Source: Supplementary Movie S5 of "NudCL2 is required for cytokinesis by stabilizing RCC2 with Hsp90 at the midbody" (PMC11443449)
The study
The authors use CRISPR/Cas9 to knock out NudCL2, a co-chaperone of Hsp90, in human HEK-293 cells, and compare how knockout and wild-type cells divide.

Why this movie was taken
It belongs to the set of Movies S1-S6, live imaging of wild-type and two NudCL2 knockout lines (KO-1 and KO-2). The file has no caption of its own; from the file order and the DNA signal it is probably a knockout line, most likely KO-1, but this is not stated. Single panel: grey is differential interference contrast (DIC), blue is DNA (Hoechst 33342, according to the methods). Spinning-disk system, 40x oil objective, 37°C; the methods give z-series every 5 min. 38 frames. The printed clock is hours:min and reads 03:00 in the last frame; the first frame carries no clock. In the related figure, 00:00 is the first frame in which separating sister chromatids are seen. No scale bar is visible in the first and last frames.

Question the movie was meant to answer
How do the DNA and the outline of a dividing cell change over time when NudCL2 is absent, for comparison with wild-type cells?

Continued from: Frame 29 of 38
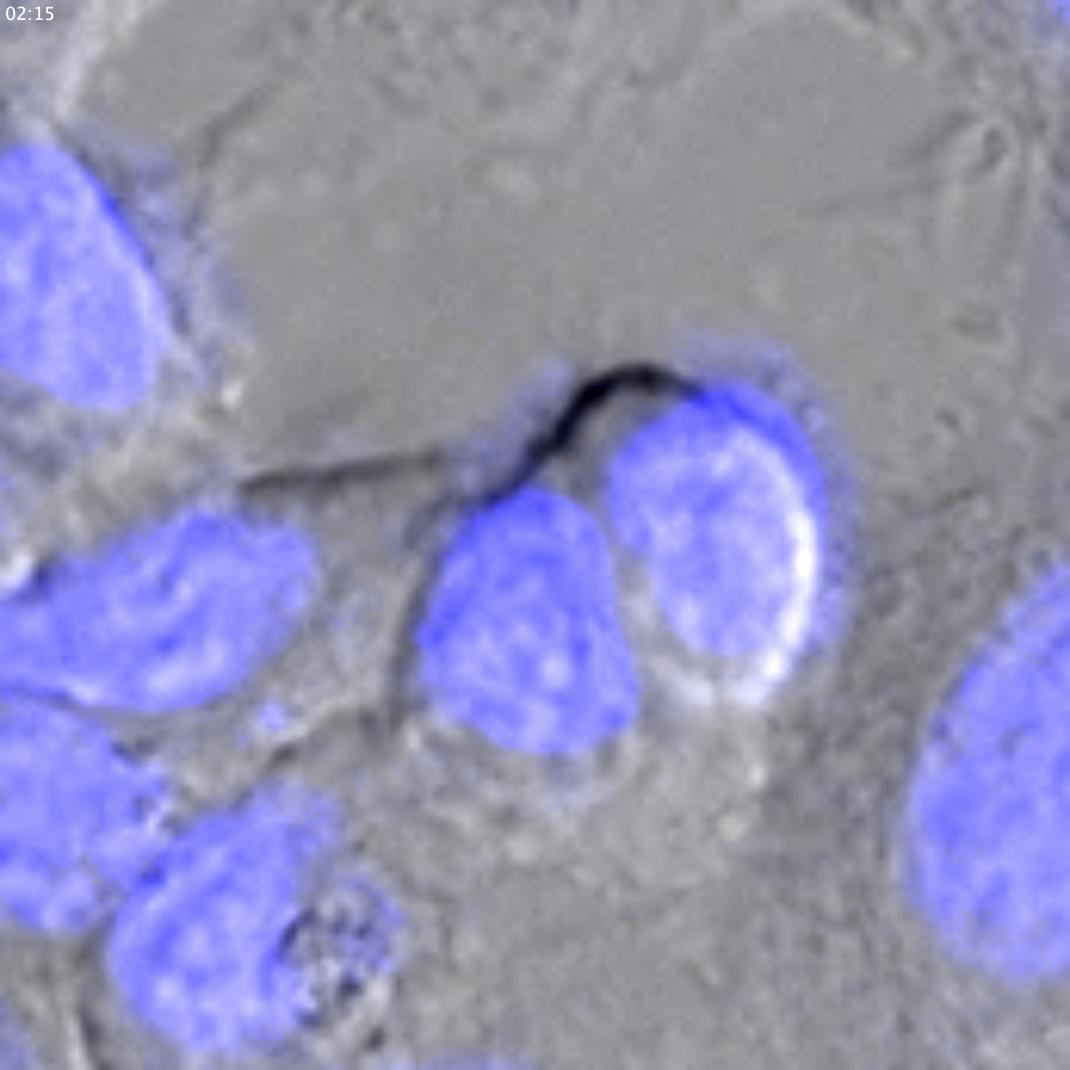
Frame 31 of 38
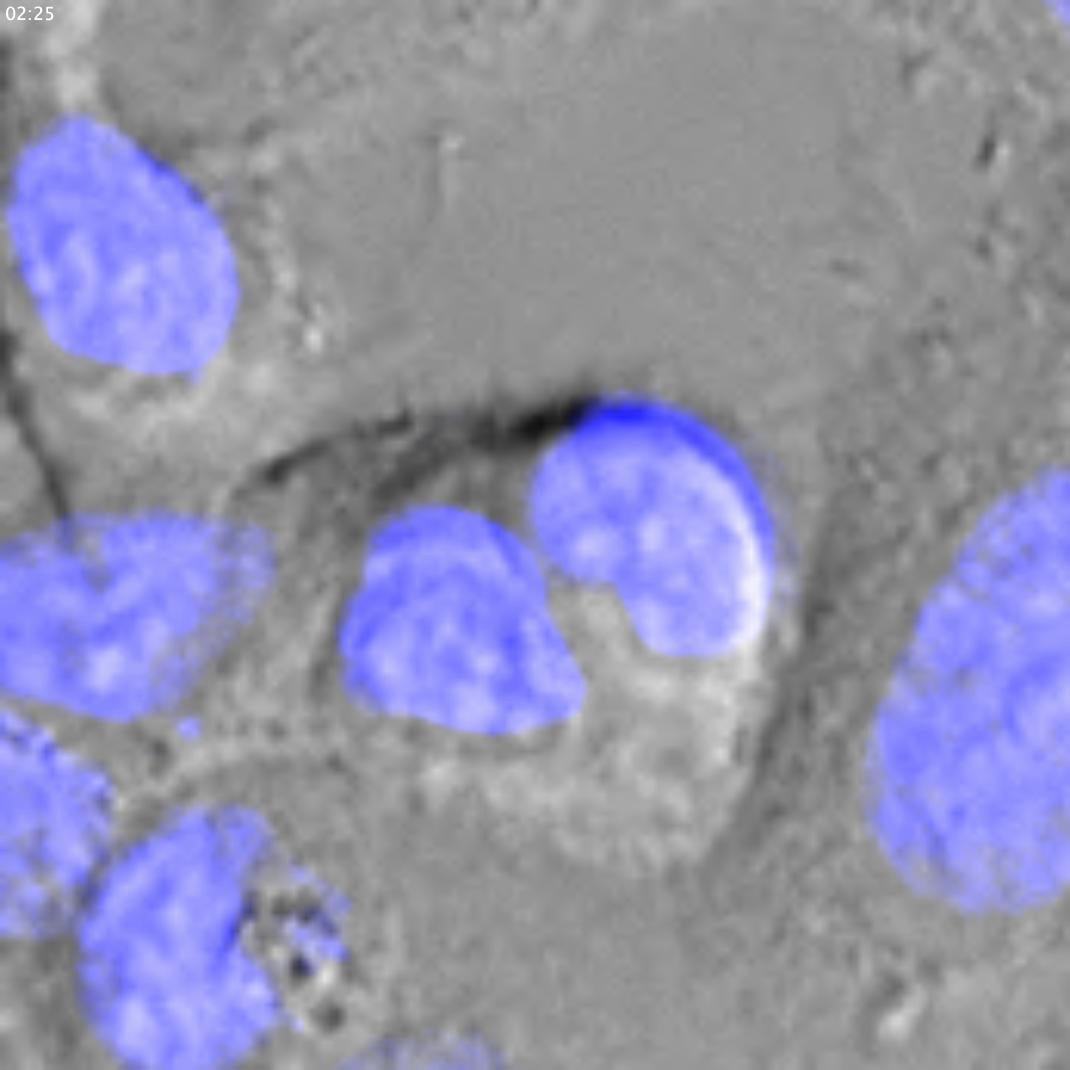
The pair is spreading again on one side, and its two nuclei now seem to sit in one shared patch of cytoplasm. The bright rim that curled under the dented nucleus loosens at 02:20. By 02:25 granular cytoplasm runs from the cleft between the nuclei to a broad area below, with a new edge facing the large-nucleus neighbour. That rim was therefore probably the steep side of a raised nucleus and not a lasting cell boundary. Furrow regression into one binucleate cell gains weight, although a thin membrane between overlapping daughters could still be missed.

The smooth oval nucleus flattens, then indents deeply on its facing side. A dent returning there suggests that a centrosome or Golgi presses on the envelope, or that rotation had hidden it; the image also sharpens at 02:25, so focus may have helped hide it.

The free edge's thick arc relaxes into a flatter margin, perhaps as tension redistributes through re-forming adhesions. The pair shifts farther than the vesicle-bearing neighbour, so some movement is probably real. No DNA bridge is visible.

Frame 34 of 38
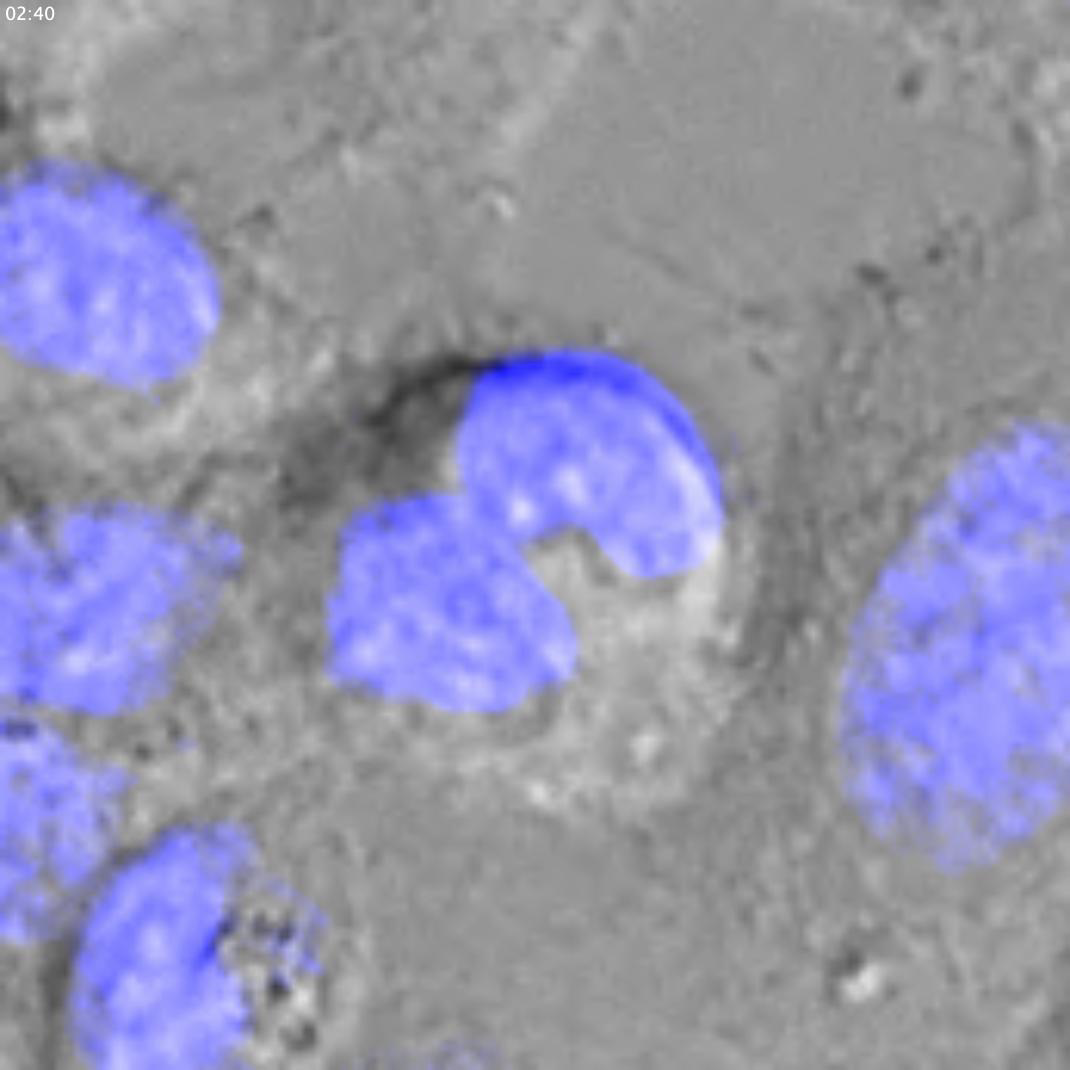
The two nuclei have come together around one shared patch of cytoplasm. The narrow gap survives at 02:30, then closes by 02:35 and stays closed at 02:40, mainly because the dented nucleus moves toward its partner. Their Hoechst signals now meet with no visible line between them, which fits a binucleate cell after furrow regression. It is weak support, because nuclei of overlapping daughters would also touch in projection, and touching signals do not show that the envelopes have fused.

The dented nucleus bends further into a horseshoe whose hollow faces the granular cytoplasm. The dent persists as the nucleus moves, so a local load is likelier than rotation. A clustered centrosome and Golgi, with dynein pulling both nuclei toward them, could explain the dent and the approach, but neither is labelled.

The dark free edge shortens and the bright rim fades by 02:40, suggesting the steep side is flattening, though focus may contribute.

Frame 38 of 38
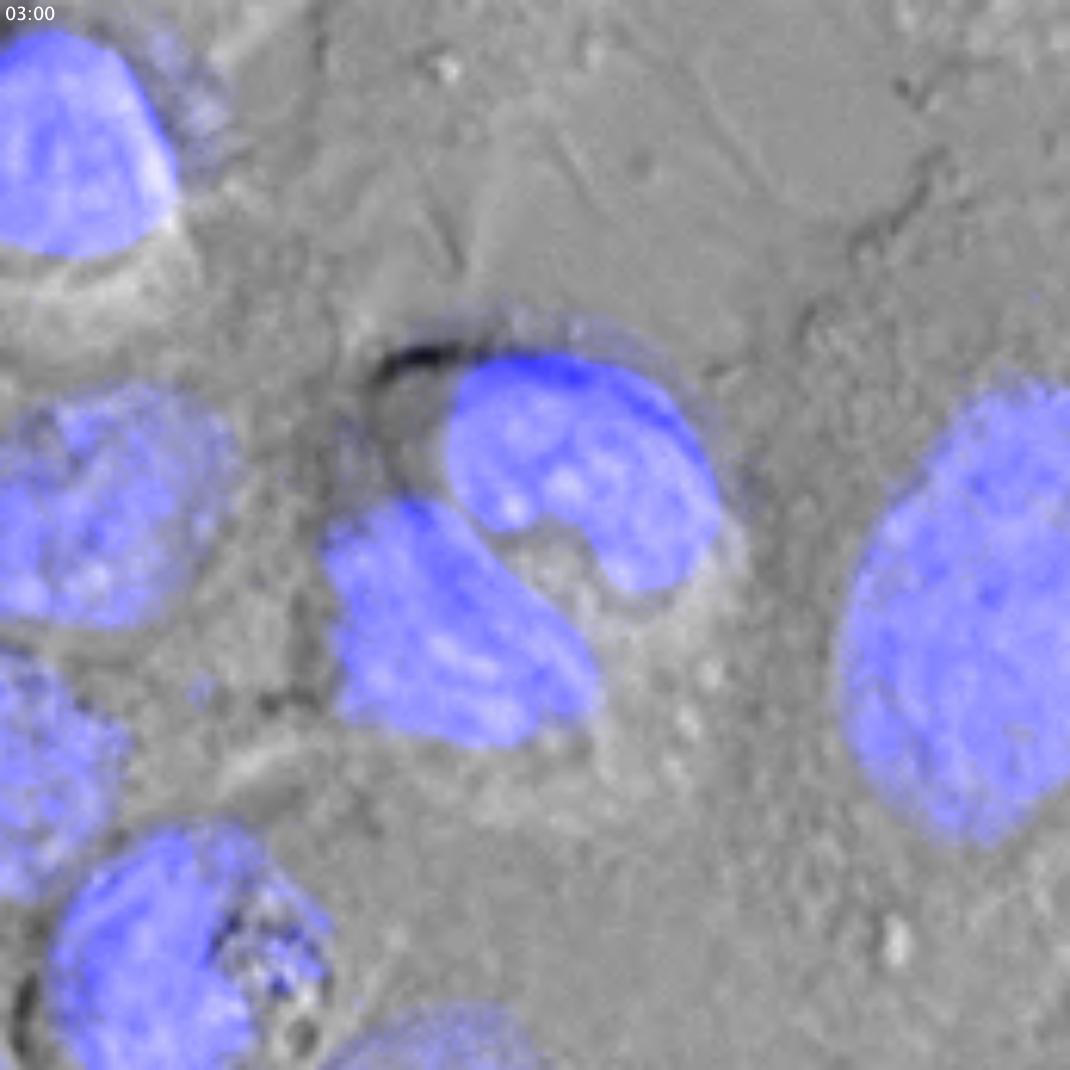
The two nuclei end the movie still paired, three hours after the sisters parted, with neither dividing again. Their contact was brief: a thin gap is visible again from 02:45 and persists to 03:00. The dented nucleus keeps its horseshoe shape, while its partner lengthens and flattens along the gap, probably because the two press on each other or share a cytoskeletal load.

The dark free edge pulls in from a broad, ragged slope at 02:40–02:45 to a compact arc by 02:55, and neighbouring cytoplasm seems to fill the space it leaves. That arc curls down toward the cleft, as if outlining a separate body around the dented nucleus, which argues for a daughter with its own membrane. On the opposite side, granular cytoplasm still borders both nuclei without a clear boundary.

Furrow regression into a binucleate cell therefore remains plausible but unproven, as does completed abscission. The nuclei have never drawn apart on a thin bridge, however, as the daughters do by about two hours in two companion recordings, and this favours failed separation. No persistent chromatin bridge or clear micronucleus is visible; late Hoechst haze reaches beyond the nuclei and is probably background.

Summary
A dividing cell must separate its sister chromatids, pinch with an actomyosin ring, then hold the furrow until abscission cuts the midbody bridge. This HEK-293 cell, probably lacking NudCL2, started rounded with one off-centre chromosome bar and small DNA pieces beside it. By 00:00 the sisters had parted and the cortex was folding in, unevenly; by 00:05–00:15 the furrow had nearly closed. At 00:25 a boundary still separated the daughters while one nucleus swelled faster than the other. They then slid over one another (00:30–00:35) and came out side by side as two lobes (00:40–00:55). The view jumped at 00:35, but the neighbours keep their arrangement, so this is very probably the same pair. From 01:00 to 01:15 the lobes flattened into one outline around two interphase nuclei of similar size. The nuclei stayed paired until 03:00, mostly a narrow gap apart, while the surrounding cytoplasm spread, moved and recoiled. One nucleus became horseshoe-shaped. Neither divided again.

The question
The movie answers it partly. The DNA goes from one bar (frame 1) to two masses (frame 2), then to two neighbouring interphase nuclei (frames 14–38), so chromatid separation and nuclear reassembly do not need NudCL2, if this is a knockout cell. The outline rounds, furrows deeply (frames 2–7), overlaps (frames 8–9), reappears as two lobes (frames 10–13) and flattens around both nuclei (frames 14–38). The nuclear centres were farthest apart at 00:15, then drew about a fifth to a third closer and stayed there. In companion Movie S4, where the daughters draw apart joined by a thin bridge, the same distance more than doubles between 00:15 and 02:35. Movie S1 also shows a thin bridge; S6, like this movie, keeps its nuclei together. The contrast fits furrow regression into a binucleate cell, which I think likelier than two overlapping daughters. Without a membrane or midbody marker, abscission cannot be judged. The genotypes are not printed in the movies, and one cell cannot establish a knockout effect.

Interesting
First, the furrow closed and only afterwards did the division between the lobes fade, which points to holding or cutting the bridge more than to starting the ring. NudCL2 stabilises myosin-9 (PMC7360774), so a weak cortex is one guess. Trapped DNA is another: Hoechst signal lay in the cleft at 00:05–00:30, and DNA kept in the furrow can end in a binucleate cell when the abscission checkpoint fails (PMC5192180). Confidence is low, because no strand was seen. H2B-mCherry with membrane and myosin markers, and staining for the bridge proteins PICH and BAF, would separate these.

Second, one nucleus is dented toward granular cytoplasm, clearly by 01:50 and as a horseshoe by 03:00; a nucleus in S6 is lobed too. The dent is definite; its cause is a guess. A centrosome–Golgi cluster with dynein pulling, or a weak lamina, could explain it, and NudCL2 loss is known to amplify centrioles (PMC6700069). Pericentrin, Golgi and lamin staining, with dynein inhibition, would test this.

Third, a neighbour at 03:00 has a nucleus at least 1.6 times larger in projection than either nucleus of the pair. It could be polyploid or simply flatter. It is not special to this movie: a flat cell beside the separating daughters in S4 also has a nucleus larger than theirs. Nuclear volume and integrated DNA content in both genotypes would tell.

